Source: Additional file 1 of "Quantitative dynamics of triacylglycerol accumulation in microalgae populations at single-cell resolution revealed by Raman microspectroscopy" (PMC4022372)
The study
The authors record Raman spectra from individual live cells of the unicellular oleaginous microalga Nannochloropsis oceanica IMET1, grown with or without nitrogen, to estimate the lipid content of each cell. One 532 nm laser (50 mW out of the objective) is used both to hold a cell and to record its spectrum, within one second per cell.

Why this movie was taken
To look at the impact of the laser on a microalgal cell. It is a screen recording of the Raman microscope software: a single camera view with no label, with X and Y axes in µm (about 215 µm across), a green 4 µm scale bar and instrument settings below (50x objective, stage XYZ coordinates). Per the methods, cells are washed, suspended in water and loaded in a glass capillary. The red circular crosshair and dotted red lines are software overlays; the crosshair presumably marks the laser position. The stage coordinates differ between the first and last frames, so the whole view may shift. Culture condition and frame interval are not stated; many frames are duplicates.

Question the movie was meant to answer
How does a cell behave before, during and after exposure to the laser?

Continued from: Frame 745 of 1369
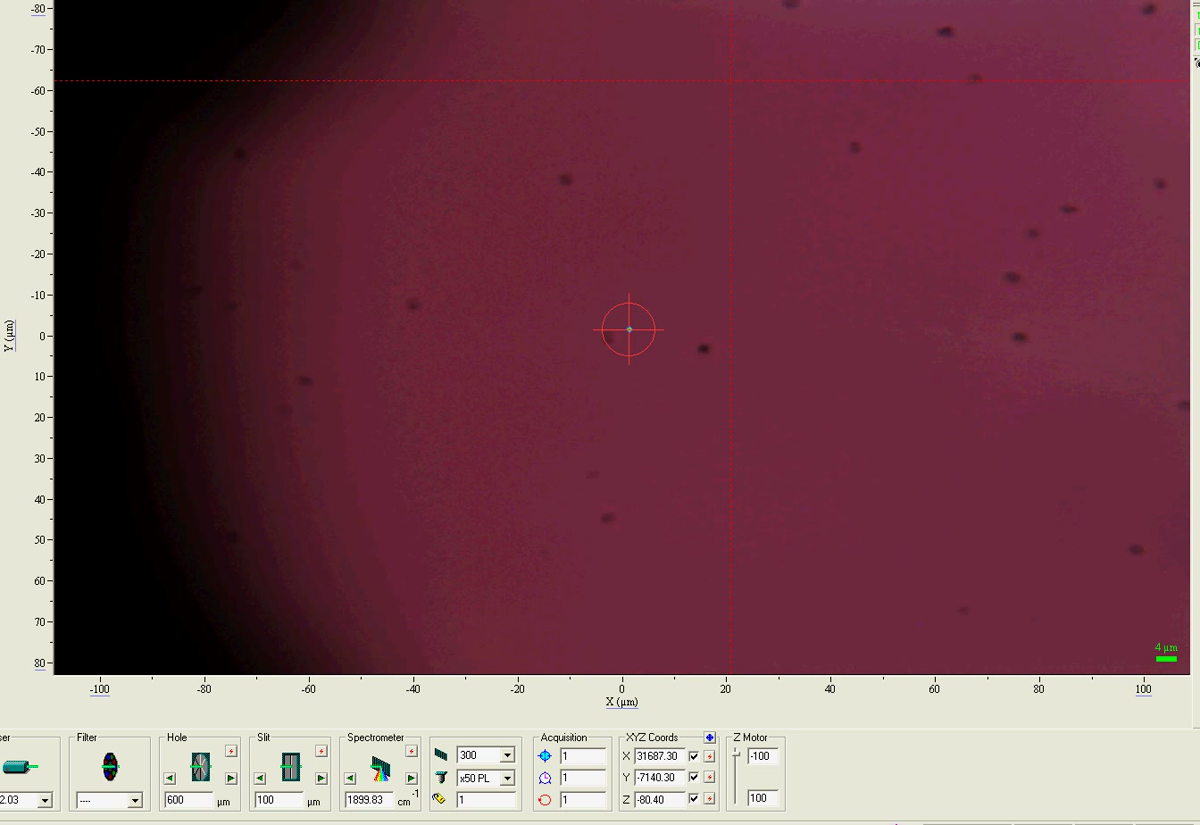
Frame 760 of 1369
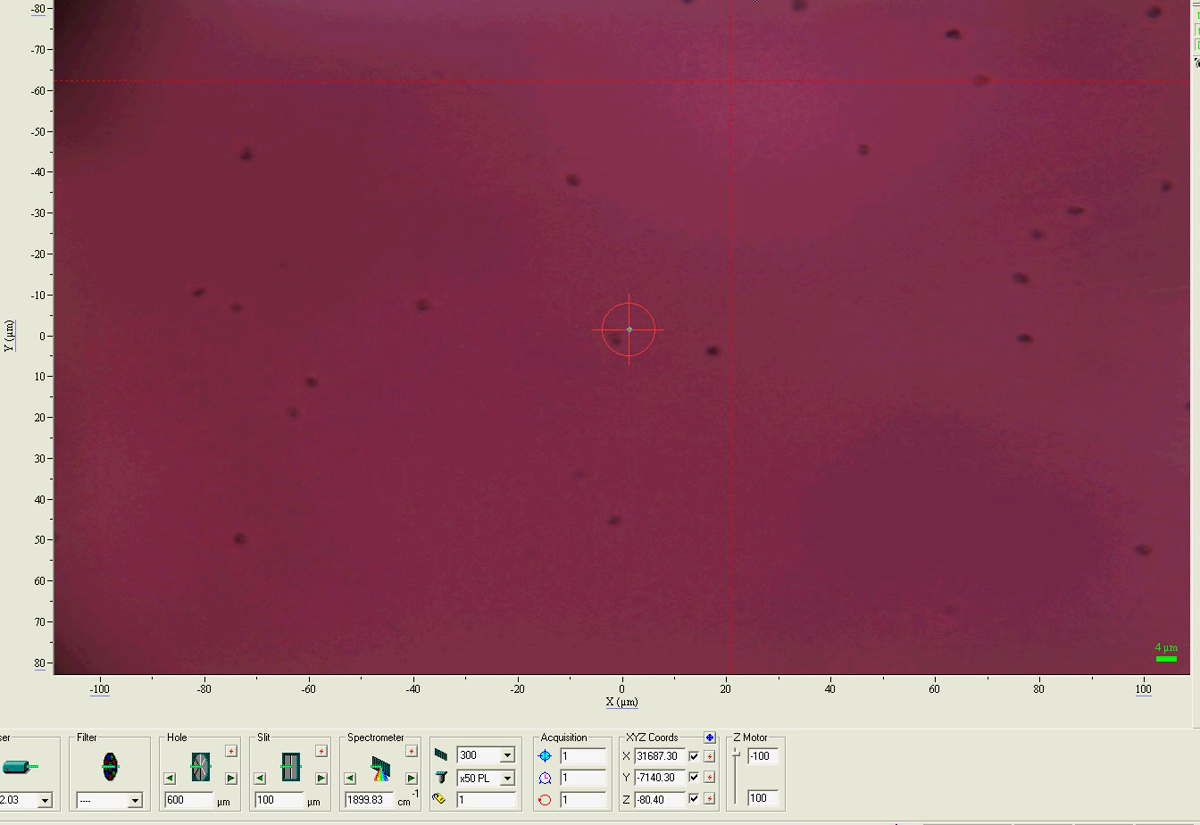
The cells show little new movement of their own, because the picture is still sliding into place. Those hidden on the shaded side reappear singly and dark as the light returns, so their absence was only poor illumination.

The cells shift together by another 1–2 µm to the right, in steps that coincide with the changes in lighting, and the exposed cell goes with them. That brings it to roughly 3.5 µm from the crosshair centre, but its outer neighbour moves about as far, so this is a shared shift rather than optical attraction.

Very faint marks, probably dirt in the optics, move about 2.5–3 µm the opposite way. This favours a moving optical element displacing the image over renewed flow, although two layers of water moving in opposite directions could look similar. A cell held by a fixed beam would appear to slide with its neighbours in a displaced picture, so the shared shift does not tell us whether it is still held. The cell remains whole, and it does not glow.

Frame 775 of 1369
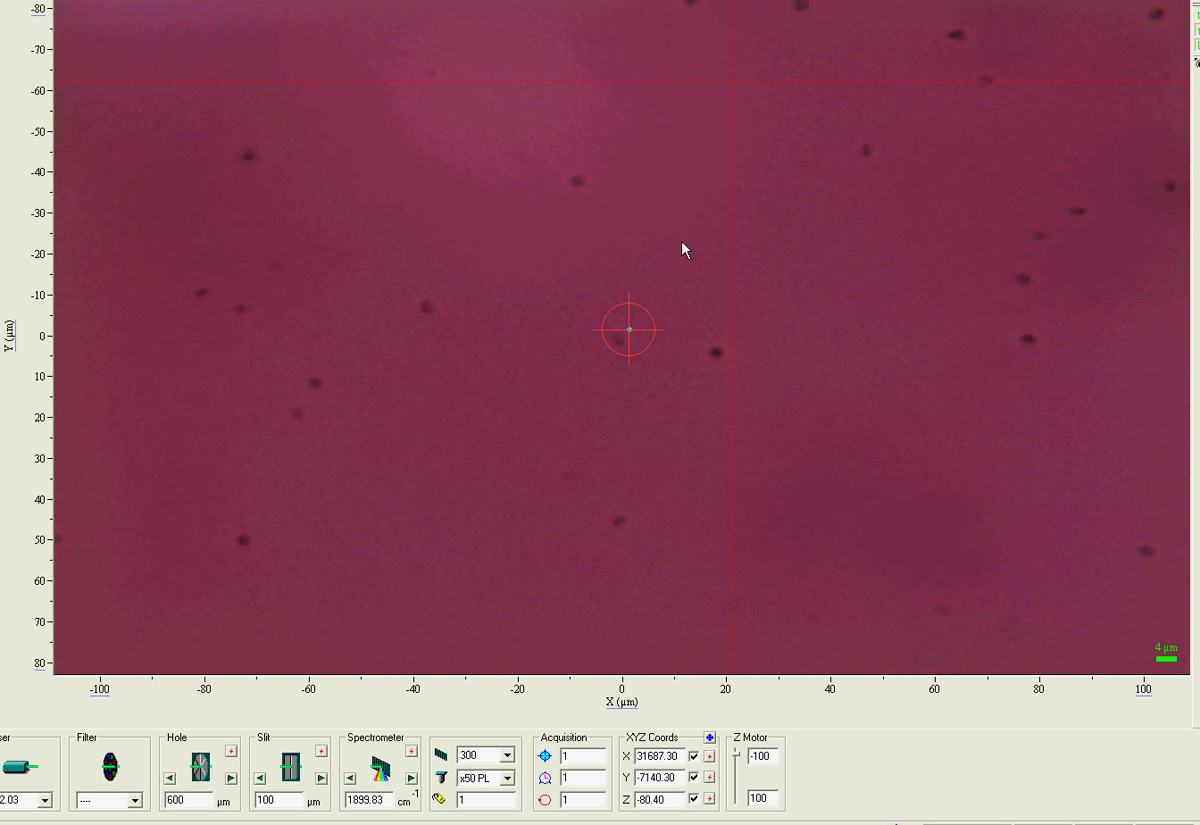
The exposed cell is back almost exactly where it sat before the view went dark, although the other cells have moved on. The cells hold their positions for most of the interval, then all step about 0.5–1 µm to the right together just as the last corner shadow clears. The exposed cell steps with them, and its spacing from its outer neighbour, about 19 µm, does not change.

The very faint marks again step about 1–1.5 µm the opposite way at the same moment. That repeat strengthens the explanation that an optical element settling into place displaces the image, rather than flow carrying the cells.

The exposed cell now lies about 3 µm from the crosshair centre, within about 0.4 µm of its place before the blackout, while every other matched cell has advanced by at least 1 µm and some by more than 6 µm. This is what a hold at the focus would do. Contact with the wall remains possible, but the drift of the others shows that sticking was not general. The cell has kept its size and outline, so no gross damage shows; viability cannot be judged.

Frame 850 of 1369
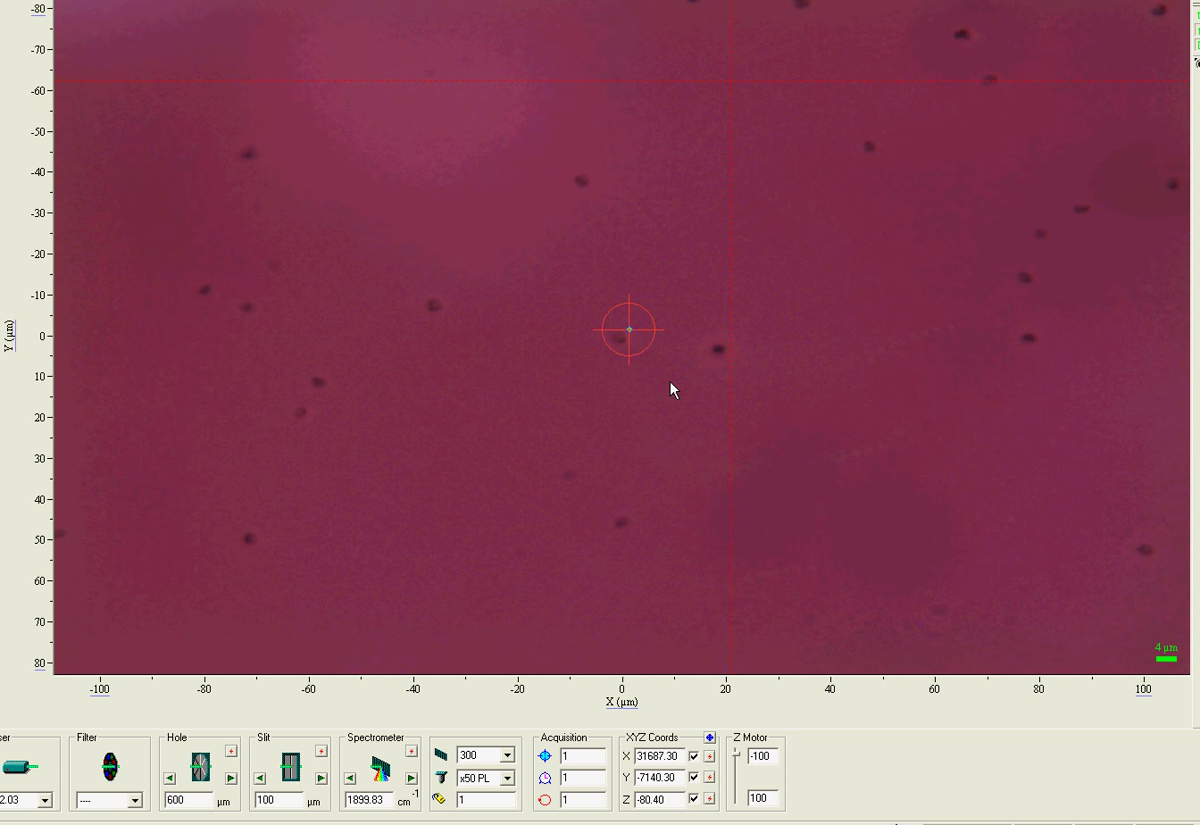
The exposed cell stays pinned while the cells around it drift and jiggle again. Several left of the crosshair creep steadily about 1–1.4 µm to the right, while others shift by 0.5 µm or less. The stage readout is constant and the faint marks barely move, so this looks like the slow, uneven drift of the baseline. The different speeds probably reflect different depths or proximity to the capillary wall.

Once the picture has settled, the exposed cell has almost no net movement and steps only about 0.03 µm between updates, no more than fixed dirt does. Nearly all other cells step 0.1–0.2 µm, including several that hardly drift. So this cell has lost its jitter as well as its drift, as it had on arriving at the focus. An optical trap, or radiation pressure holding it against the wall, would explain this best; firm sticking to the wall is the alternative. It does not glow. Either its fluorescing pigment stays bleached under the beam, or the beam is off and the wall alone holds it.

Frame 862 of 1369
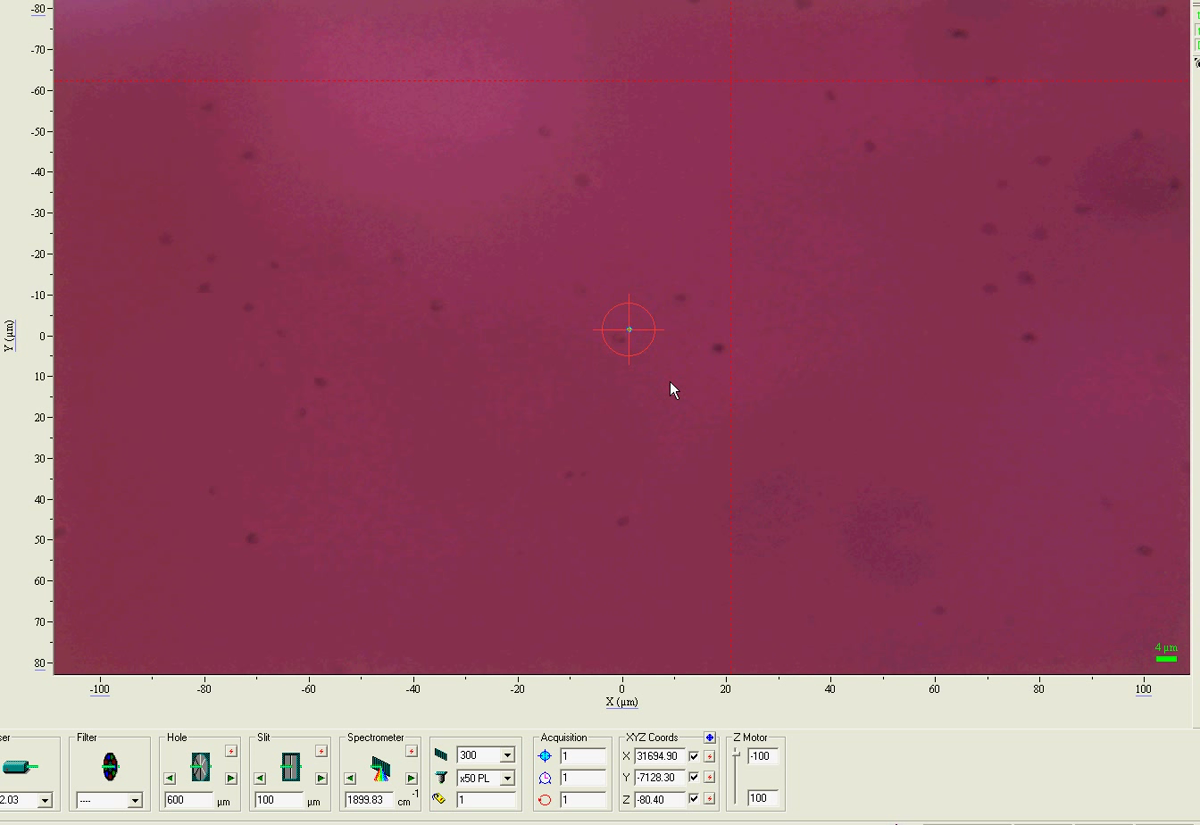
The cells have not multiplied or moved by themselves: the operator is shifting the stage, and this frame blends the old and new camera images. Nearly every clear cell has a pale twin about 7.5 µm to its left and 12 µm higher in the view. That offset matches the stage readout's change of 7.6 and 12.0 µm, and both copies are fainter than before, as overlaid exposures would be. Division is ruled out, since daughters would lie side by side and take hours to form, and the paling is not bleaching.

The exposed cell has a twin displaced by the same amount as the others, about 13 µm from the crosshair centre, so the stage is carrying it out of the focus. The move reverses the vertical part of the one that brought it in but goes further left. The cell shows no lag behind its neighbours. Either the beam was off by then, or its pull was too weak to resist a quick step of this size. The blended exposure hides the moment of release.

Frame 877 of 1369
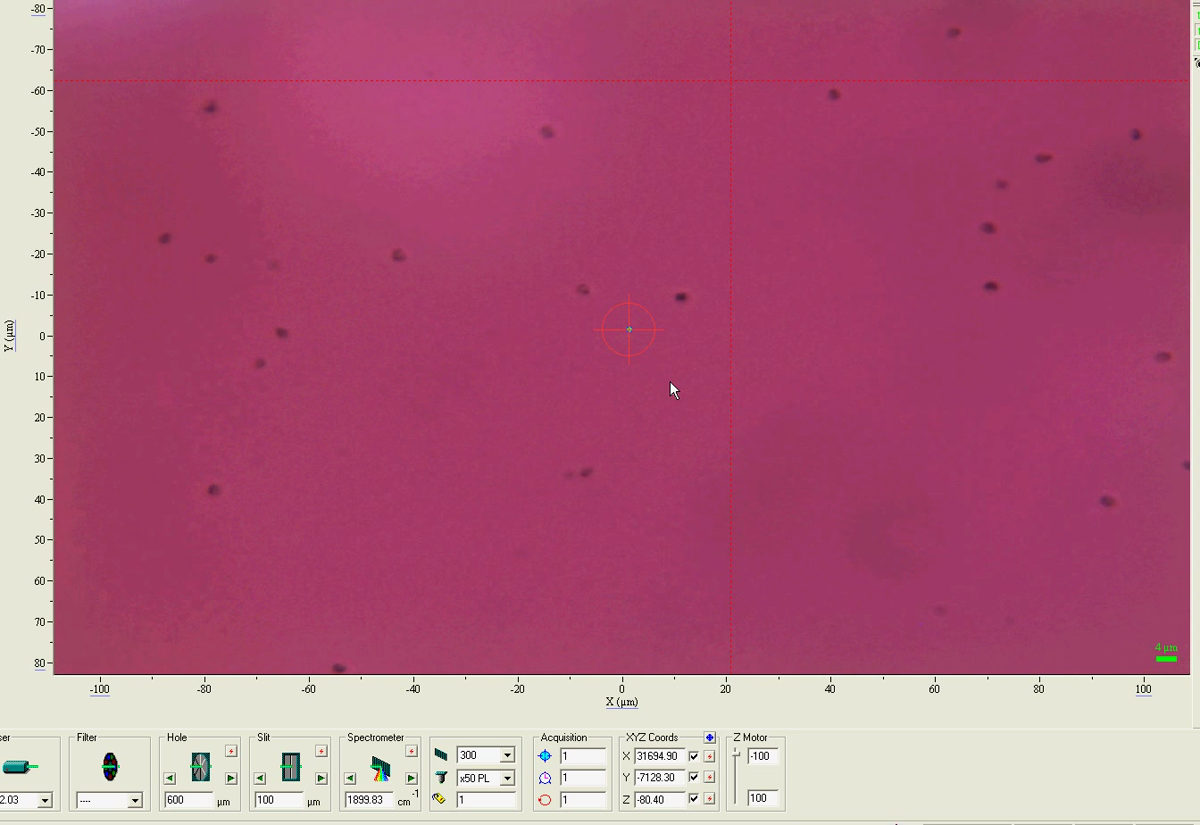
The exposed cell has been released: it is carried to its new place with all the others, and none stays behind in the focus. The older set of images fades out early in the interval, leaving one sharp, dark copy of each cell at the position of the former pale twins, which confirms the blended exposures. The circle is empty and the spot where the cell was held is blank, with neither glow nor laser mark, so the earlier glow came from the cell. The cell and its neighbour, still about 19 µm apart, each lie roughly 13 µm from the crosshair centre.

The exposed cell now has a pale centre and a darker rim, and blocks about 23% of the light at its darkest point, against about 31% before it reached the focus. Lost pigment could contribute. Defocus would also give a ring, and other cells pale or darken by comparable amounts without exposure, so this is weaker evidence of bleaching than the vanished glow.

The small pair below the crosshair is not a dividing cell: its fainter member was already there and did not move with the stage, so is probably dirt.

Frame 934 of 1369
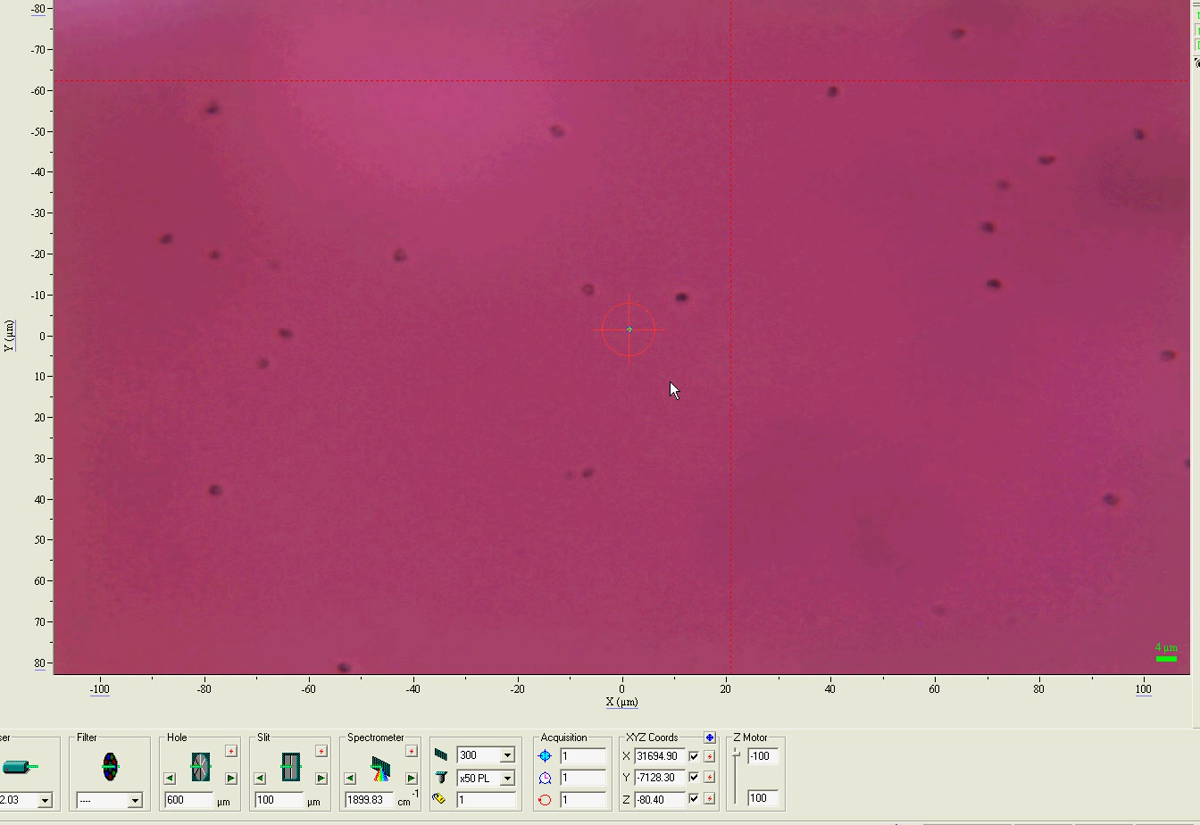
The exposed cell is drifting and jittering freely again, now that it is out of the focus. It moves about 1 µm to the right and wobbles by roughly 0.2 µm between updates, as it did before exposure, after having been pinned at the focus. Most other cells creep the same way by about 0.2–1 µm, and one above and left of the crosshair covers nearly 2 µm. The stage readout is constant and several faint marks stay put, so this is motion in the water.

That it came free directly after leaving the focus favours an optical hold over lasting adhesion to the wall. The stage step could instead have shaken loose a weakly stuck cell, so the test is not clean.

The cell's movement narrows the gap to its neighbour to about 18 µm, but it is still about 12 µm from the crosshair centre, far beyond a tight focus, and a more distant cell moved further the same way, so it is not being pulled back. It remains paler than its neighbour and ring-like, from defocus, pigment loss or both. Regained motion shows that the cell is unstuck, but not that it is alive.

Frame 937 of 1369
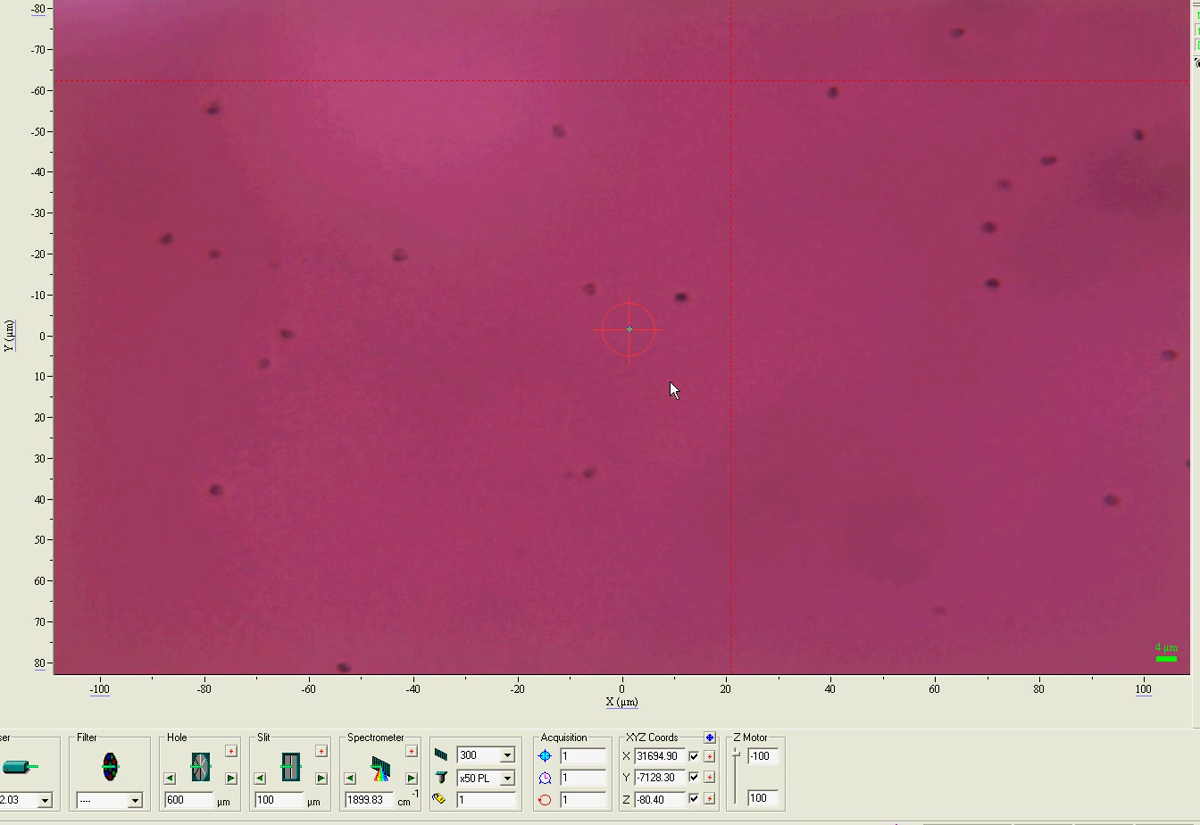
The cells did not visibly respond in these three frames. A few, including the exposed cell and the cell well above it, shift by about 0.2–0.5 µm, while most hold their positions. That is close to the limit of measurement, but it fits the slow, uneven drift and jitter already seen. The stage readout is constant, the circle is still empty and no glow shows at the focus, so no cell is being exposed or held.

The patchy change in background shade does not follow the cells and is probably the video refreshing its compressed image, not a change in their pigment or in the laser. The exposed cell keeps its pale centre and darker rim through this refresh, so the ring is not a product of the video. Its cause, depth or lost pigment, remains open.

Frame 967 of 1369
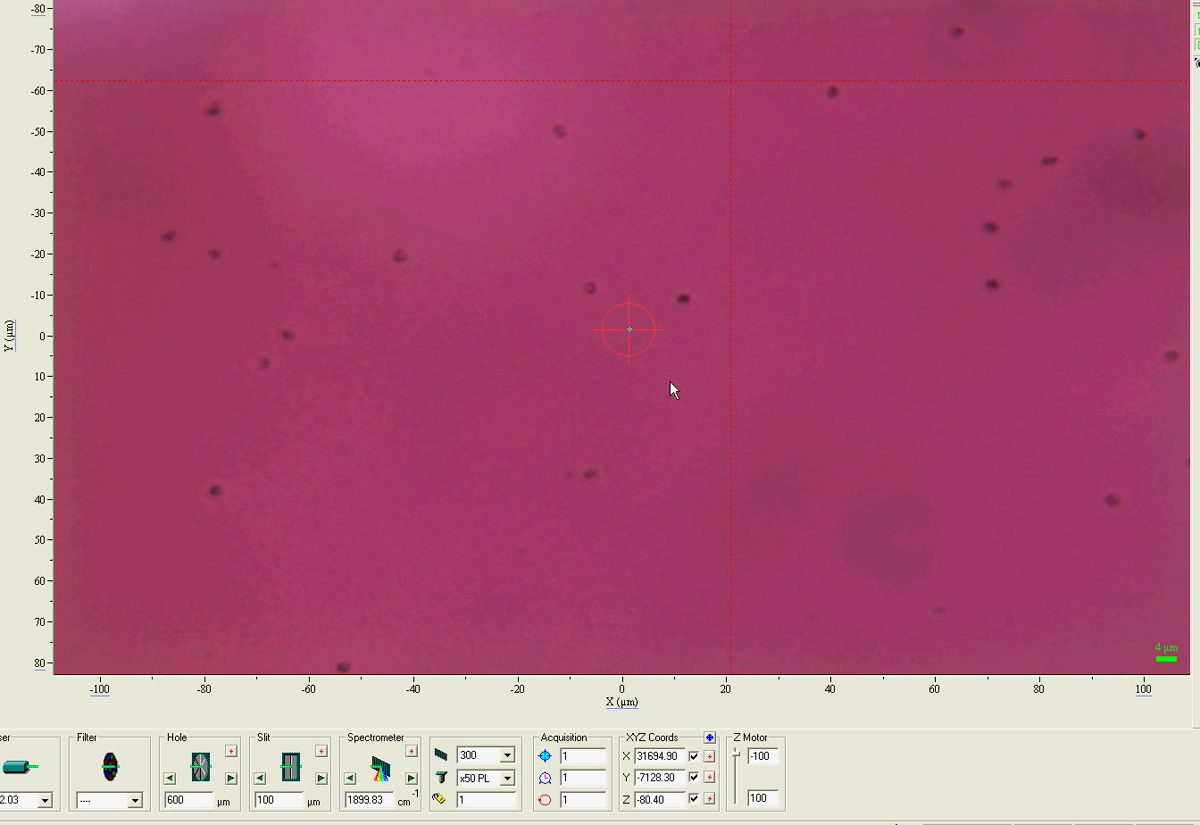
The cells stay essentially at rest, and nothing suggests the beam is acting on any of them. A few edge right by about 0.2–0.5 µm, including the outer neighbour of the exposed cell and the cell near the far right edge, while most hold their places. Steps this small could be the slow drift continuing, Brownian jiggling or measurement error.

The exposed cell does not measurably approach the focus and remains about 12 µm from the crosshair centre. Its neighbour, about 13 µm out on the other side, moves very slightly away if it moves at all. Optical attraction would bring both inward, so the exposed cell's earlier 1 µm approach is still best read as drift. With the circle empty, the stage readout constant and no glow at the focus, this is recovery time after exposure. The cell stays whole, with no swelling, leakage or delayed bursting visible, though subtler injury could pass unseen.

